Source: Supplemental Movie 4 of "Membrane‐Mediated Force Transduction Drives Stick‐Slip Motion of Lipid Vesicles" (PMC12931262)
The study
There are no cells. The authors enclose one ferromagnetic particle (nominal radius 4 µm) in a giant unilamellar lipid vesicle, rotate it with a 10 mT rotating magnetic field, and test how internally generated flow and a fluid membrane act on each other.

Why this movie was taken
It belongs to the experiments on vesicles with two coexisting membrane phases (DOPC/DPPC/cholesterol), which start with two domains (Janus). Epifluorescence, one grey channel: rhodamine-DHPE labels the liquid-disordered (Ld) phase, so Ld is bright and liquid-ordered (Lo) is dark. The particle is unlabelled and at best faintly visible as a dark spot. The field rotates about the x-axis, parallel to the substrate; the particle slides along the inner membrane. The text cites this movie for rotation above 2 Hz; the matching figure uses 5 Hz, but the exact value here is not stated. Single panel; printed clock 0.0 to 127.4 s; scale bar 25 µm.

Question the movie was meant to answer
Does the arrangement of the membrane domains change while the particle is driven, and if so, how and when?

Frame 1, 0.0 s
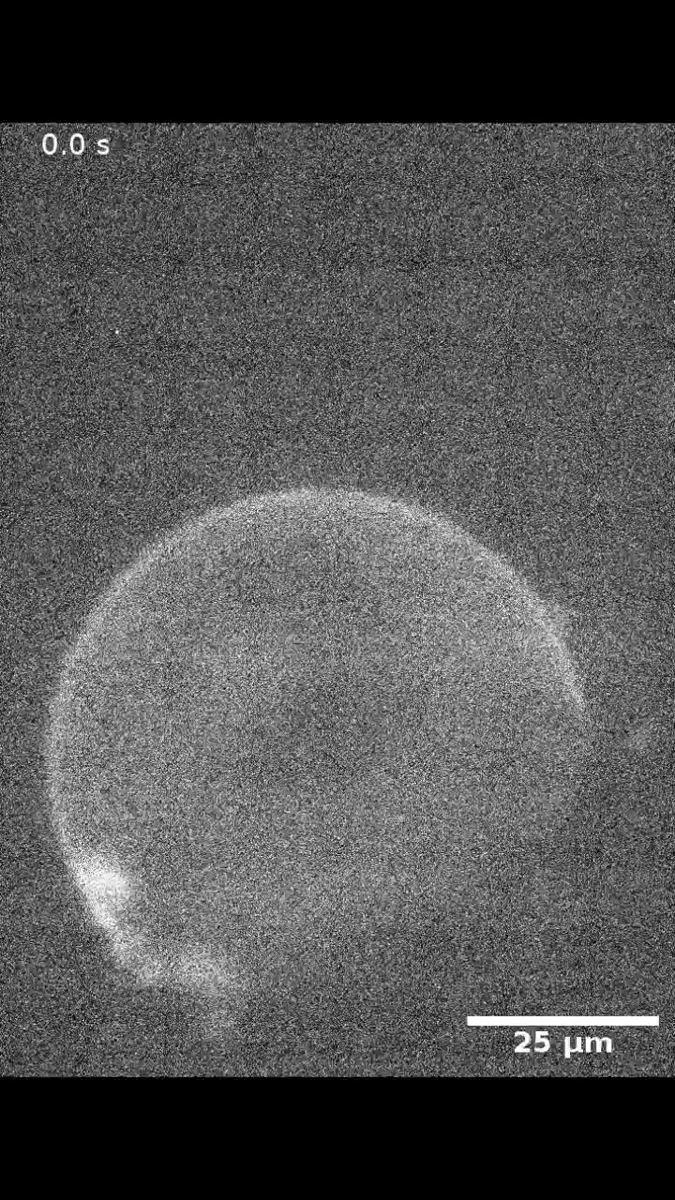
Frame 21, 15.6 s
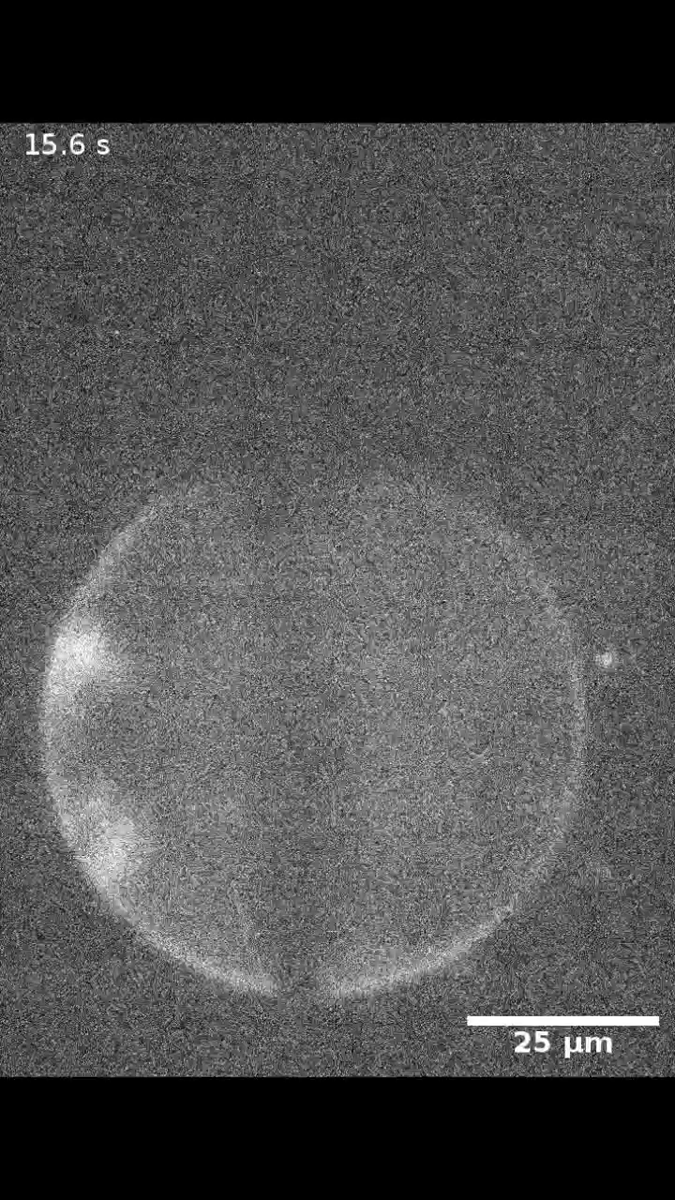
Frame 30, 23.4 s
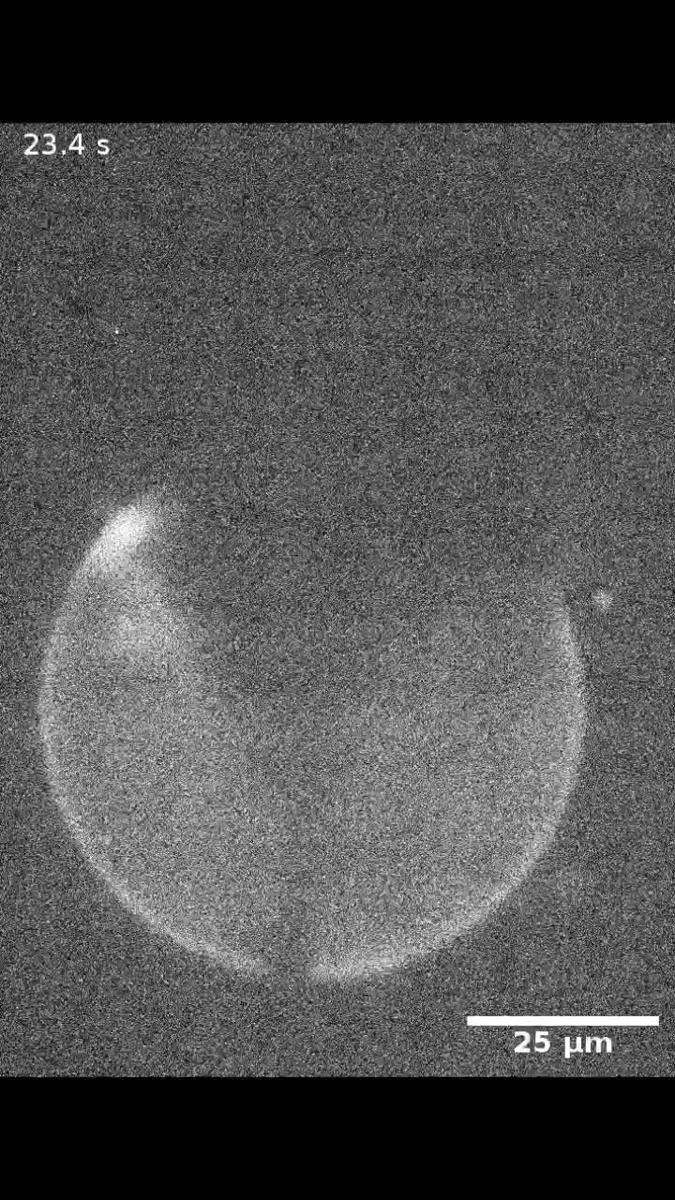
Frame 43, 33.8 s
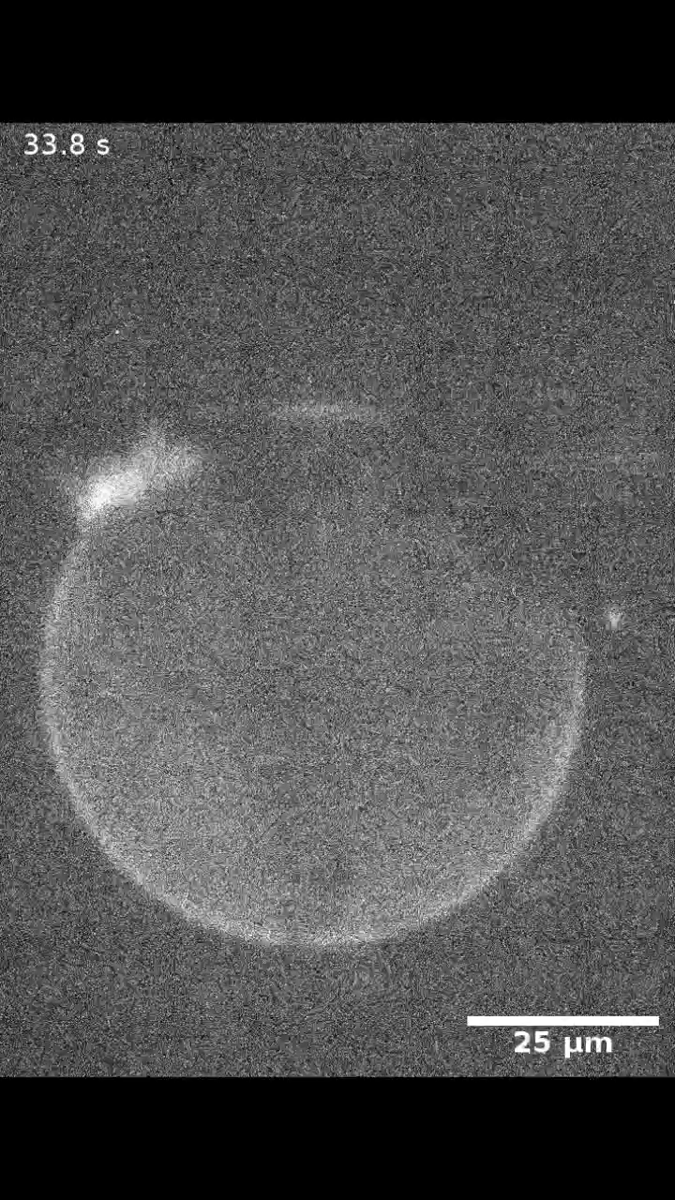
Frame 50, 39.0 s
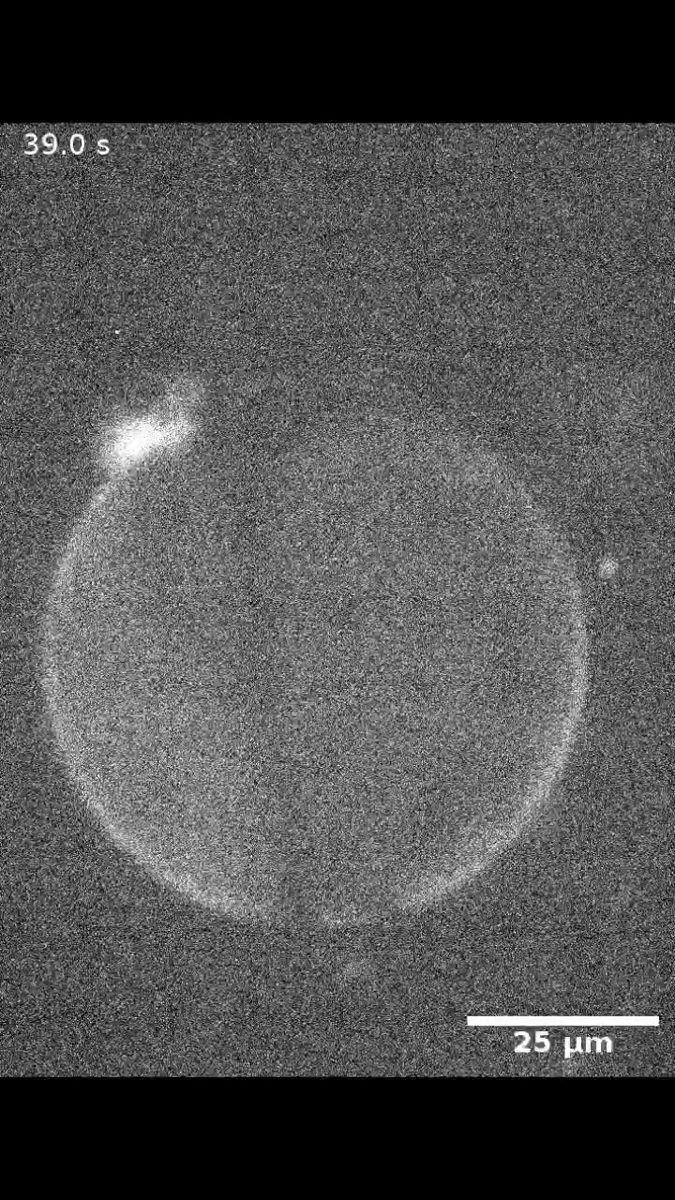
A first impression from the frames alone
The wide part of Lo appears to travel round the vesicle about once per 57 s, as if the membrane belt turns about the field axis. Seen: the broad unlabelled stretch is at the lower right until about 10 s, at the top right from about 20 to 40 s, at the lower right from about 46 to 66 s, at the top right from about 75 to 100 s, and at the lower right again from about 104 s to the end. Successive appearances alternate between top and bottom at 26-30 s. Onsets and ends on the same side repeat after about 55-60 s. On both occasions a rounded Ld sheet rises across the face and closes over the top right (33.8-42.9 s and 91-105 s). Inference: the membrane belt rolls round the field axis. The notes' 'flank down, face up' recirculation and the rim gap changes would then be partly domain boundaries passing from one face to the other in projection. One turn of a 70 µm vesicle in 57 s gives a belt speed near 4 µm/s, within the range measured for the lipid patches. It would be about 7 of the 8 s beats, so the membrane would turn much more slowly than the particle circles. Caveat: only about two turns are covered, and the times are read from sampled frames.

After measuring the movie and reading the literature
Uneven membrane band seems to circle the vesicle
While a spinning magnetic bead circles inside a lipid vesicle, one edge of the dark membrane band opens alternately at the top and bottom about every half minute, as if that part of the membrane were slowly carried round the vesicle about once a minute, though the other side does not keep the same rhythm.

What is not settled comes first. The movie adds both faces of the vesicle, so no test here shows directly that membrane passes over one face and returns by the other. The indirect test supports one-way travel in Movie 4, has an unclean control, and fails in Movie 5.

What is seen is firm. The right edge of the dark Lo belt opens alternately at the top and bottom rim. After removing repeated frames and fitting the outline, the half-periods are 33, 26 and 29 s and the period is 58-59 s. Top and bottom are opposed at zero delay and match at about half a period, also with the final standstill left out. Only about two cycles exist. The left edge does not share the rhythm, so 'the belt turns' is too broad: one of two edges does. The pattern and the vesicle's advance stop together at about 118 s, as expected if driven.

The same alternation appears in the only other belt movie, at 10 Hz, on its right edge, with a period of 24.5 s. That makes 2 of 2 belt vesicles. Two vesicles cannot establish a frequency law.

Does the edge travel round, or slosh? In Movie 4 right-half brightness cycles once per period, about a quarter period away from the gap difference, in the same sense in both halves. This fits a wide Lo patch crossing one face and then the other. But the left half, used as a control, also cycles, and Movie 5 gave no clear relation. Bright patches on the left cap follow about 104 s and nothing at 57 s. Rigid turning is excluded; differential turning or eddies remain.

The paper describes this movie only as road formation, and Figures 4, 5 and S4 add no period or turning. It does measure domain rotation when the field spins about z; my turn rates of 0.0035 and 0.0041 per drive cycle fall in that cloud. Its point-force model already has one-way flow all along the midline, so slow transport round the belt is close to what the authors' own model predicts, although far-field model speeds are lower than 3.9 µm/s.

My verdict: a real, unreported alternation, most likely net non-rigid membrane transport (about 60%), with eddies or sloshing possible. It is a modest extension of the source paper. Two-face imaging of several belt vesicles at set frequencies would decide it.

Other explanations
1. Local recirculation (eddies) plus boundary tilting, without material turning fully round. For: vortex-like defect paths with an equatorial particle; patches move up fast near the midline and down slowly farther out; 104 s against 57 s. Against: the brightness cycle in quadrature, itself imperfect. About 22%.
2. Standing slosh or line-tension shape change of the right domain. For: top and bottom rims cannot tell a standing from a travelling first harmonic; left-half control also cycles; direction test failed in Movie 5. Against: Movie 4 loop has the same sense in both halves. About 14%.
3. Rigid rolling. For: vesicle advances. Against: patches at 104 s, left edge. About 3%.
4. Artefact (drift, repeated frames, focus). Below 1%; gaps are large, duplicates removed, circle tracked.

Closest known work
PMC12931262 (source, opened): nearest. Same: membrane flow driven by the particle, membrane rotation rate by domain boundary (z-axis), one-way midline flow in the model. New here: a roughly 57 s (5 Hz) and 24.5 s (10 Hz) alternation of one belt edge in rolling mode.
PMC12407311 (opened at passages): rotating magnetic cluster inside a droplet; internal flow moves the droplet; surface velocity depends on cluster position; no lipid domains.
PMC5670181 (abstract only): simulated 2D vesicles turn one way under internal rotating particles.
Source refs 13, 14, 18, 19 and 33 (sphere membrane flow, domains in shear, PEG-PLA vesicles) not opened, so an earlier report there is not excluded.

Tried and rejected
Free-radius circle fit failed early and was replaced. Movie 3 tilt as a period: 140 s, R2 0.66, debris near 300 s. Brightness quadrature in Movie 5: no clear relation. Left-half brightness as negative control: not clean, counts against specificity. Left belt edge, Movies 4 and 5: no half-turn delay. Left patches at 57 s: R2 0.0. Lap spectrum at top left: not clean. Total gap width does not explain brightness (r up to 0.45 in magnitude near zero lag, -0.58 at 23 s).

